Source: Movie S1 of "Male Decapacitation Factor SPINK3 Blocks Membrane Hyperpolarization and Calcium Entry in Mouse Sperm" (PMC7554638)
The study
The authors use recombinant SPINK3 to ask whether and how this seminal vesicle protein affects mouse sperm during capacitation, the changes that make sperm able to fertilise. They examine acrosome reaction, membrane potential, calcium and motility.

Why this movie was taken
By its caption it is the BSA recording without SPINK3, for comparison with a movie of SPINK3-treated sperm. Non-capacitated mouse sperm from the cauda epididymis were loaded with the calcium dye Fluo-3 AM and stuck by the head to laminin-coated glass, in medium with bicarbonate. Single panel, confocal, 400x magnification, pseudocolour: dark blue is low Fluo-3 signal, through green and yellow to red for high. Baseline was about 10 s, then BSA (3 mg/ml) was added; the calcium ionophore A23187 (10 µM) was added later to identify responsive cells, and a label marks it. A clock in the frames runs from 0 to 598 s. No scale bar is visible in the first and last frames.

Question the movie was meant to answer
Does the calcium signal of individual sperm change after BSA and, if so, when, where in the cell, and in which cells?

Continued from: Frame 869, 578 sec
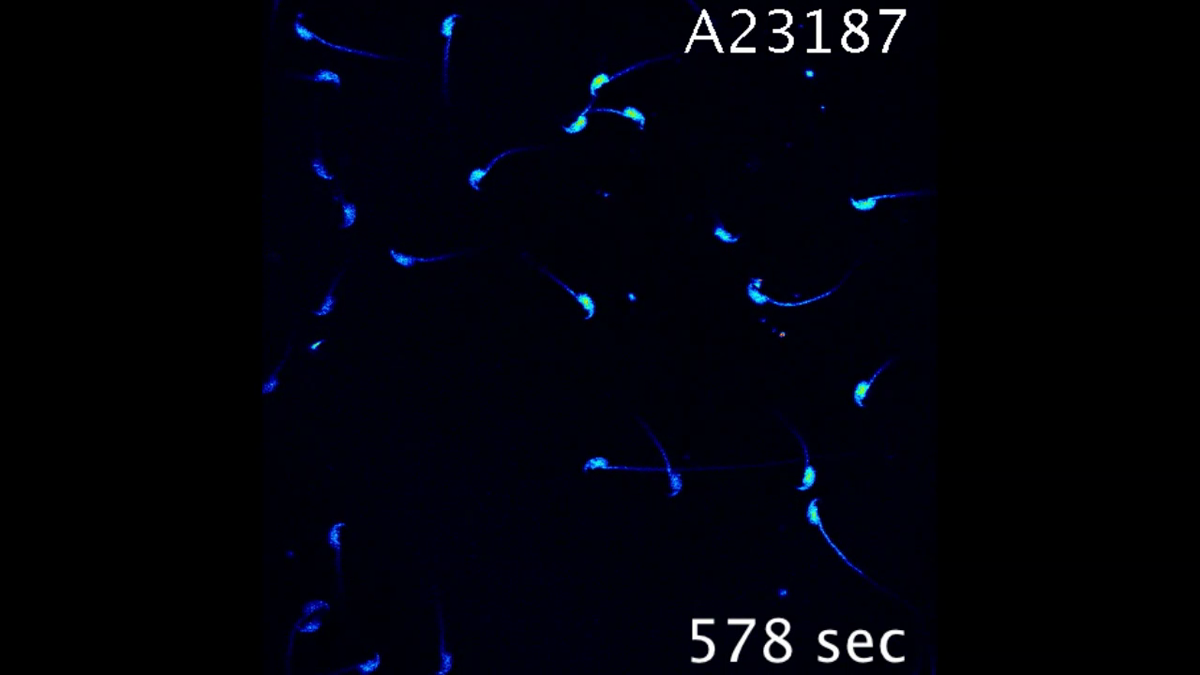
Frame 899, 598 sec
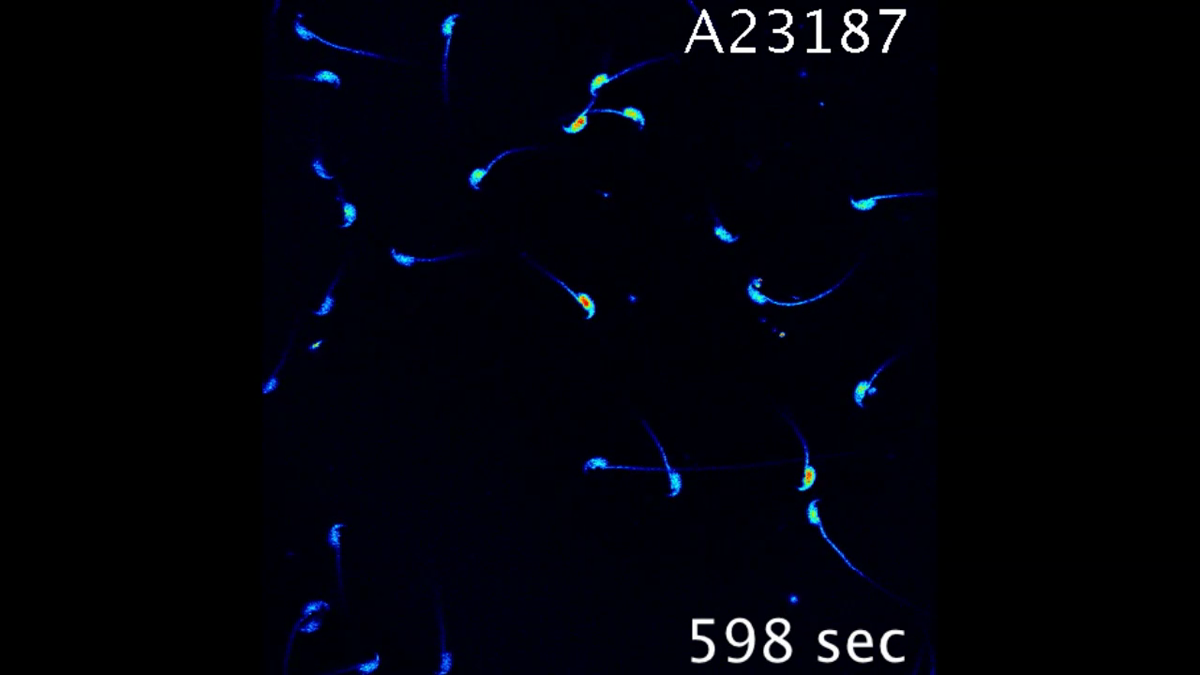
The ionophore has now returned every faded sperm close to its own BSA plateau. Fluo-3 in the central head, the lower head of the upper group and the upper cell of the lower pair climbs steeply until about 589 s and then more slowly, reaching about 90 percent of each cell's highest level after BSA. The head to the left of the upper group, the sperm crossing its neighbour's tail and the faded left-hand heads likewise reach about 80 to 95 percent of theirs. The peaks remain in the rear and middle of the head, and no head abruptly loses dye.

The sperm that never faded change little beyond recovering from the fluid disturbance. Each cell thus ends near a level of its own, high or low, whether BSA or A23187 raised it. The dim left-hand heads are therefore not weak responders: they carry less usable dye or lie less well in the optical section, and BSA had already taken them nearly as far as the ionophore does. That shared ceiling may be dye saturation, or entry through A23187 meeting extrusion, so it does not prove that calcium itself reached the same concentration.

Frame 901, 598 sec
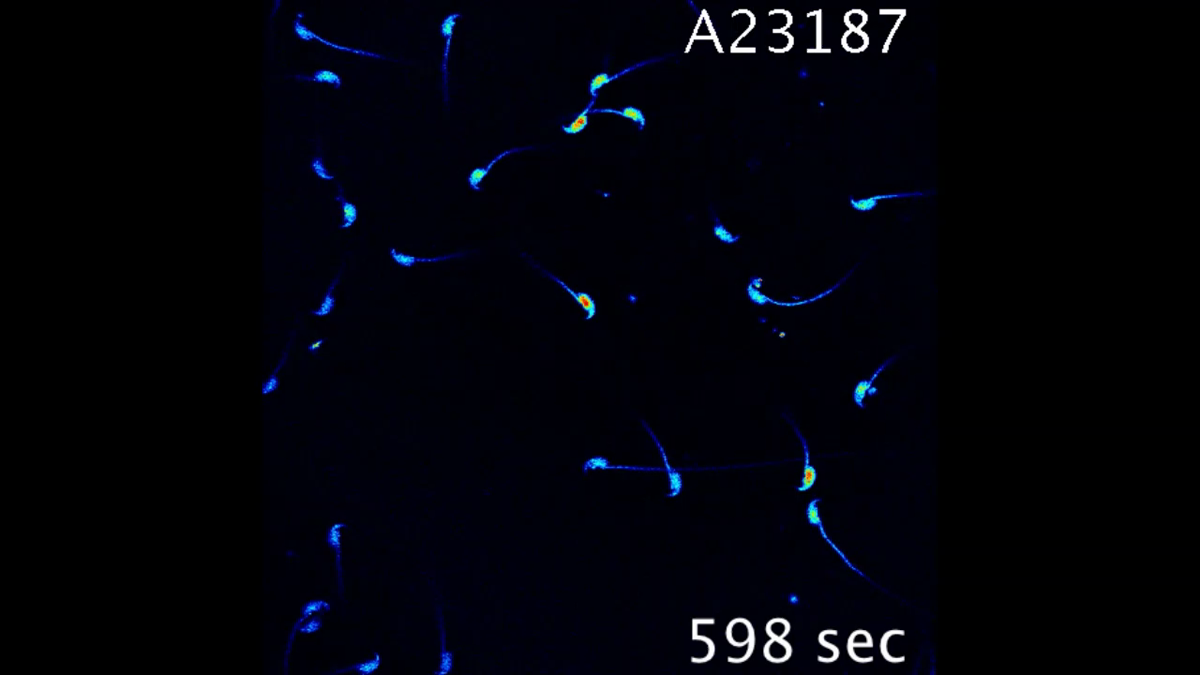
The sperm do not change further: the clock still reads 598 s, and the three strongest heads keep the same Fluo-3 level, peaking in their rear and middle. So short an interval cannot show whether A23187 has reached a true maximum.

The recording therefore ends with a partial answer. After BSA, nearly every sperm raised head calcium signal above its own start within tens of seconds and held it for minutes. A subset, about nine of the 25 heads that can be followed, then lost most of it, each on its own schedule, and the rest largely kept it. The ionophore raised the faded heads again to near their earlier plateau, so they still held usable dye and falling calcium probably explains most of that loss. The tail-to-head spread reported in other work (PMC2775032) was neither resolved nor excluded here, because most principal pieces were too dim. This movie has no mock addition, so by itself it links the rise to BSA only through timing and the return of some cells to their starting level.

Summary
Mouse sperm balance calcium entry or release against extrusion; from other work, CatSper in the tail and PMCA4 are main players. At 0 to 7 s Fluo-3 was low in nearly all heads. BSA arrived at about 9 s, swung the anchored cells by flow and briefly put them out of focus. From 15 s head signal rose, first in the upper group, the central head and the upper cell of the lower pair. By 22 s about 22 of 25 heads that could be followed exceeded their own start, and by 67 s all did, at a median of about threefold. Heads near the left edge were dim and slower but rose as much in proportion. Midpieces brightened after the heads.

The plateau then ended cell by cell: the pair's upper cell fell from about 218 s, the upper group's lower head from about 280 s, the central head from about 350 s, and others by 491 s, several back to their starting level. By 547 s about nine of 25 had lost most of their rise, while most others largely held. A23187 arrived at about 550 s, and from about 566 to 570 s it raised the faded heads, and scarcely the others, to roughly 80 to 95 percent of their BSA plateau. Falling calcium therefore probably explains most of the fading.

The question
Individual sperm do change calcium signal after BSA: compare 0 s with 67 s and 205 s. When: within about 6 to 20 s for most, with a plateau of minutes and an end that differs between cells (280 to 491 s). Where: the resolved rise is in the rear and middle of the head, with later midpiece gains; a start in the principal piece is neither shown nor excluded. Which: essentially all of them, three with the strongest absolute signal; the real division is between cells that later recover and cells that stay high. In other work 98 percent of mouse sperm heads responded within 20 s, through CatSper, with the tail leading by two to three seconds (PMC2775032). In the companion SPINK3 movie the same addition also swung the cells, yet of nine sperm attached throughout only one rose lastingly before the ionophore, from about 150 s. Fluid addition alone is therefore an unlikely cause here, although there is no mock addition without SPINK3. Uneven dye loading, focus shifts after both additions (worst near the left edge) and heads near the top of the display limit how well responders can be ranked.

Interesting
First, the ionophore level at 598 s nearly matches each cell's own BSA plateau, bright or dim. BSA may push calcium close to what Fluo-3 can report, so differences in brightness between cells mostly reflect dye or optical position. I am fairly confident of the match, less of saturation; a ratiometric or lower-affinity indicator with minimum and maximum calibration would test it.

Second, neighbouring sperm end their plateaus minutes apart, and some hold throughout. Each cell may switch from net entry to net extrusion by itself, perhaps through membrane potential, pH or pump activity. The asynchrony is clear but its cause is a guess; image calcium and voltage together, with CatSper or PMCA inhibitors, and track acrosome status.

Third, signal peaks in the rear and middle of the head under both BSA and A23187. This probably reflects where dye and cytoplasm lie more than a local calcium source, though a neck store remains possible. I am fairly confident; test it with a calcium-insensitive co-loaded dye and fast tail-to-head imaging.

